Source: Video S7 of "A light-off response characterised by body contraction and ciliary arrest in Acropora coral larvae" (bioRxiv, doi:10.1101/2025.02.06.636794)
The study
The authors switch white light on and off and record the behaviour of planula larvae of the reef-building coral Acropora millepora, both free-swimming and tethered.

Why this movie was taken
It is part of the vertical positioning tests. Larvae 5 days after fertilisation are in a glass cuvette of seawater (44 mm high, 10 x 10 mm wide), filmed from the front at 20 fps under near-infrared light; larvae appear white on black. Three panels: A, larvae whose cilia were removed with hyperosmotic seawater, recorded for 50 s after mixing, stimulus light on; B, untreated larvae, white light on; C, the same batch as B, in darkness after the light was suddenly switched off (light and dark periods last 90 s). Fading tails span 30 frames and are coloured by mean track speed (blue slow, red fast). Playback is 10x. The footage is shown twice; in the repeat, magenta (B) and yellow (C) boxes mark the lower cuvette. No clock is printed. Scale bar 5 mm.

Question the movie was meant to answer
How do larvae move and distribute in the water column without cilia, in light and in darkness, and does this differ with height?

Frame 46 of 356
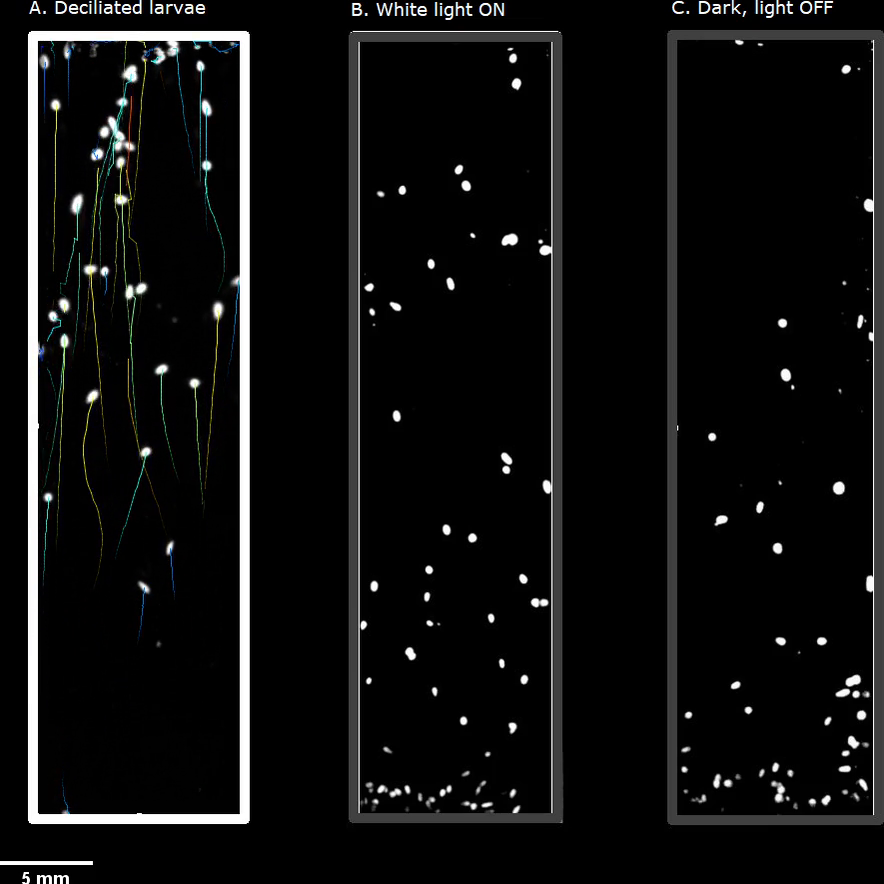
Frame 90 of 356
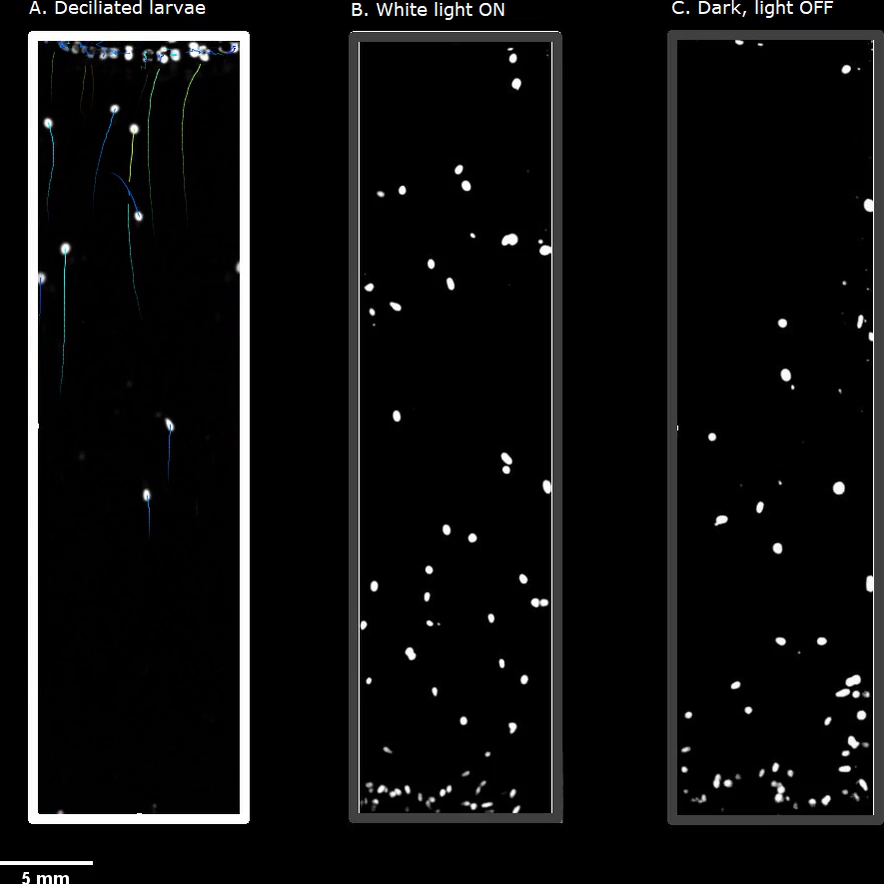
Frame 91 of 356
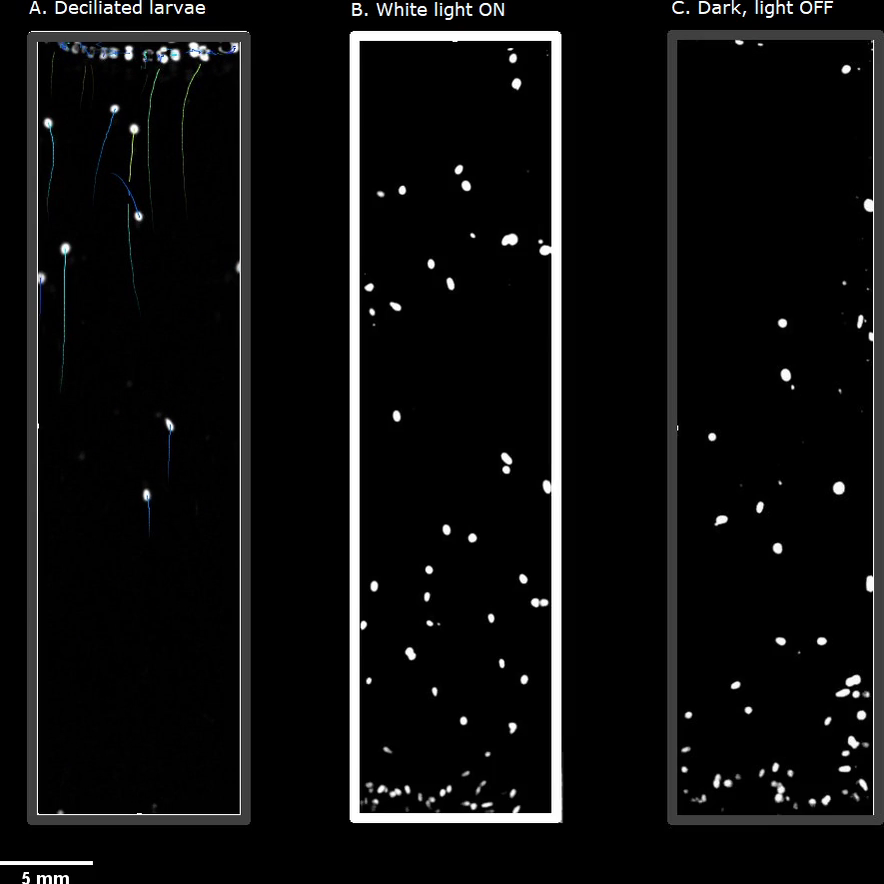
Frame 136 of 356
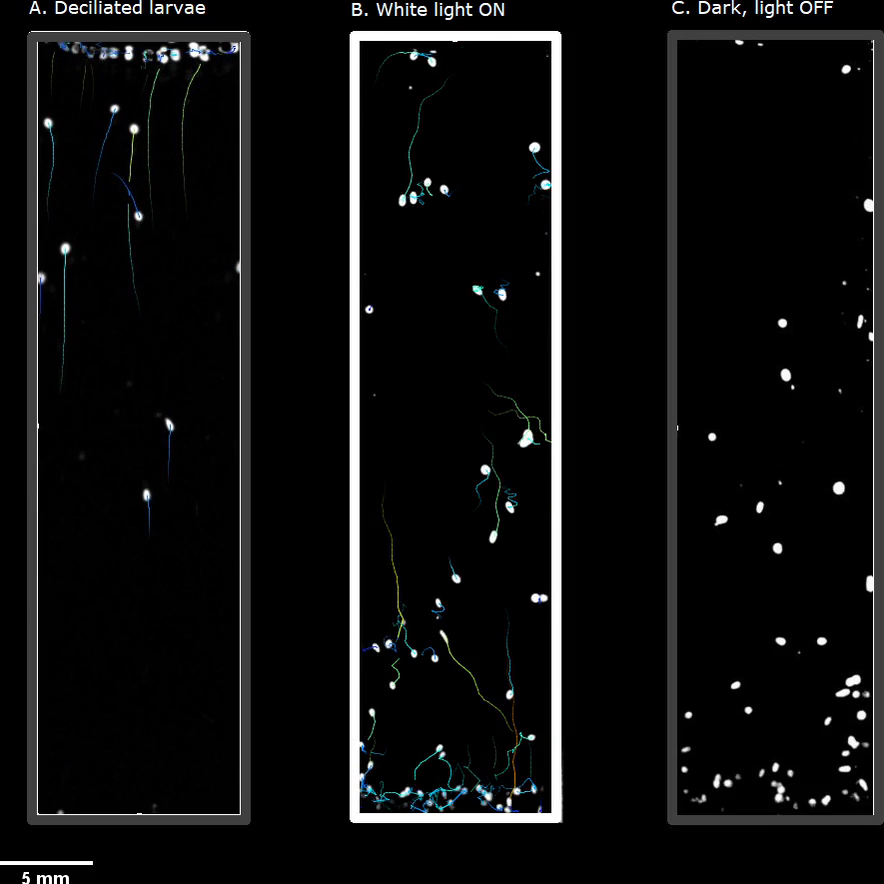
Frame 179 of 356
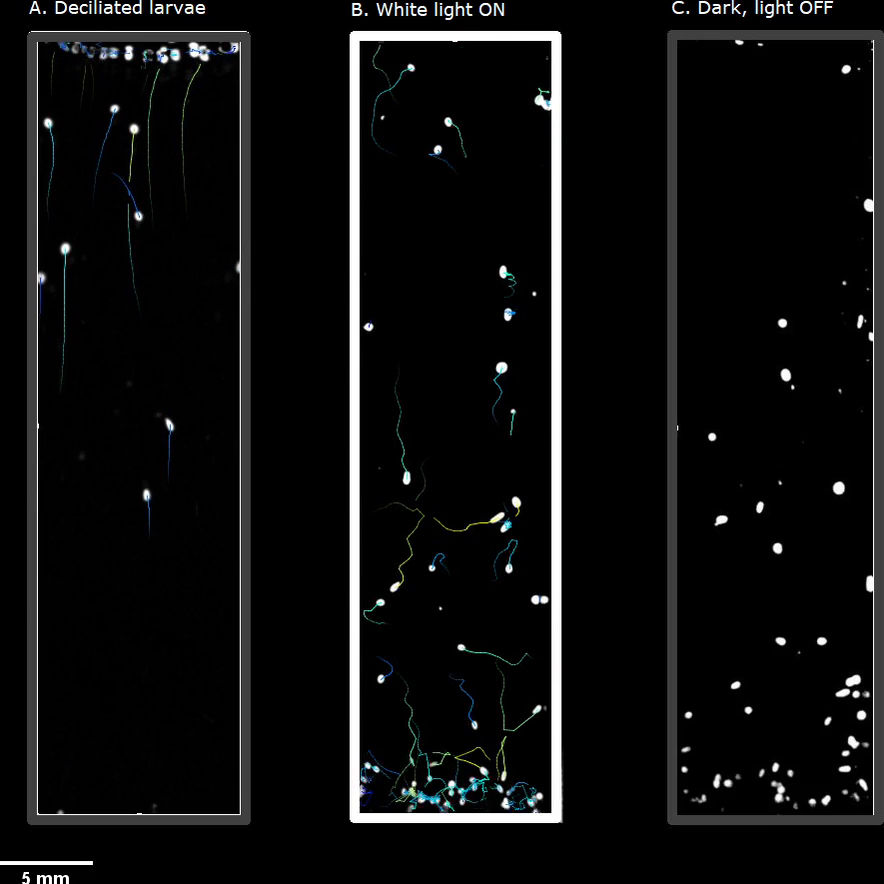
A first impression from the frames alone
Intact dark larvae behave as nearly weightless, unlike their deciliated siblings. Seen: most deciliated larvae rise quickly and pack under the surface. In the dark, several round intact larvae sink roughly 10 mm at about the speed of nearby specks, bottom larvae lift very slowly, and no surface layer forms. Inference: if intact larvae had the deciliated lift, they should lag well behind sinking specks or move up through them. Moving with the specks implies almost no motion relative to the water, unless the specks sink slowly themselves or beating cilia cancel the lift. Leftover dense hyperosmotic seawater may therefore exaggerate lift in the control, so 'stop beating and float up' could be much weaker than panel A suggests.

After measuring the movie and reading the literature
Darkened coral larvae barely rise; cilia-stripped ones do
In one movie, coral larvae stripped of cilia float up at about 0.6 mm per second, but intact larvae near the floor in the dark rise at only about 0.04 mm per second, and whether that is because they are nearly weightless, still beating weakly, or compared with a flawed control cannot be told from the movie.

The tests that would settle the cause are missing: nobody measured water density, and no intact larvae were immobilised without the salt treatment. What follows is one recording per condition.

Larvae stripped of cilia show what the body does without swimming, and the study uses them to ask whether larvae that stop beating in the dark float up. The first reader noticed that intact dark larvae do not behave like that control.

That contrast holds. Deciliated larvae rise at a median 0.61 mm/s (58 track pieces), dark larvae in the lower cuvette at 0.044 (42) and those above at 0.12 (35). The surface strip ends with 56% of bright area without cilia and 9% in the dark. The ratio relies on an inferred time base, supported by the paper's own 0.5-0.6 mm/s.

The descents are less clear. Six dark track pieces fall 8-22 mm; three are round, one is elongated but slow, and two are elongated and fast and probably swim. One has a clear speck on nearly the same path at similar speed. In wider matching, nine descending tracks go at -0.17 mm/s beside specks at -0.10, while lit descenders do not match their specks. Some specks rise on the right while others fall at mid-left, so moving water probably contributes, but speck medians do not differ by side.

Several results go against 'almost no motion relative to the water'. Dark larvae as a group gain +0.18 mm/s on nearby specks (25 tracks, CI 0.01-0.34); individual larvae mismatch in both directions; and smooth upper tracks have a range that includes both zero and the deciliated rate (n=18). So near-weightlessness is plausible for a few drifters and for the slow floor larvae, not shown for the group.

The cause is untested. Dark larvae in the horizontal movie still loop, and the paper reports patchy arrest and persistent aboral beating, so weak beating may cancel lift (about 45%). A treatment- or medium-inflated control is about 35%: the whole lift needs only 3-5 kg/m3, although immediate washing makes bulk brine less likely. The published drag idea looks too weak, since 20 um cilia cost only 6-7% of speed by estimate.

The authors already state that dark larvae do not reach deciliated values and do not gather at the top, so the core is in the source. Fig. S5, from this same experiment, was not opened. The deciding test is larvae deciliated and rested in matched seawater against larvae immobilised without salt, in the same water with neutral tracers.

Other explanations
1. The control's lift is inflated by the treatment or medium (swelling after osmotic shock, carry-over, salinity or temperature mismatch), about 35%. For: by Stokes' law 0.62 mm/s needs only a 3.2-4.6 kg/m3 deficit for radius 0.25-0.30 mm (assumed size). Results says 'artificial seawater' for A, Methods 'seawater' for the intact test. Against: larvae were washed at once; no density was measured.
2. Extra drag from arrested cilia (published version), about 5% as main cause: 20 um cilia as a solid shell slow such a body by only 6-7% (estimate).
3. Selection: floor larvae are denser, about 10%. Upper C larvae do rise faster than lower ones, but include active swimmers. Untested.
4. Descenders swim down: likely for 2 of 6 long descents; not excluded for the others, since matched descenders fall slightly faster than specks.
5. Specks sink themselves: in A specks fall on both sides (medians -0.12 and -0.17 mm/s) and one large speck at about 0.8 mm/s. This would inflate A's +0.64 offset and also C's; rising C specks show not all sink fast.
6. Tracking or playback artefact: cannot create the surface layer; affects the ratio.

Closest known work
Nearest: PMC13245902 (published J Exp Biol version of the source; passages opened): same data and same contrast; it suggests ciliary drag slows ascent. Left as new: the measured gap in this movie, the speck comparison, and the estimate that drag is too weak; all are refinements, not a new finding.
PMC7572417 (Acropora tenuis step-down response; passages opened): same light-off slowing; notes buoyant eggs and developing larvae and cites Szmant & Meadows 2006; no deciliated control in the passages read.
PMC5440398 (coral larvae as poor swimmers; passages opened): compares larvae with neutrally buoyant Artemia cysts in flow; no light-off or deciliation.
Not read: Szmant & Meadows 2006, Takeda-Sakazume 2022.

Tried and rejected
Bulk leftover brine as sole cause: weakened by the immediate wash. Cilia drag as main cause: too small by estimate. A left-right circulation from speck medians: not shown; only individual tracks suggest it. Tail length as a clock: uninformative. Frame-difference map of S2 for complete arrest: confounded by brightness and shape, and the script stopped before its S1 part; not used. A first speck match including wall-stuck specks was replaced by a check. Low-threshold specks in A include compression noise and falling debris, so that offset is approximate.

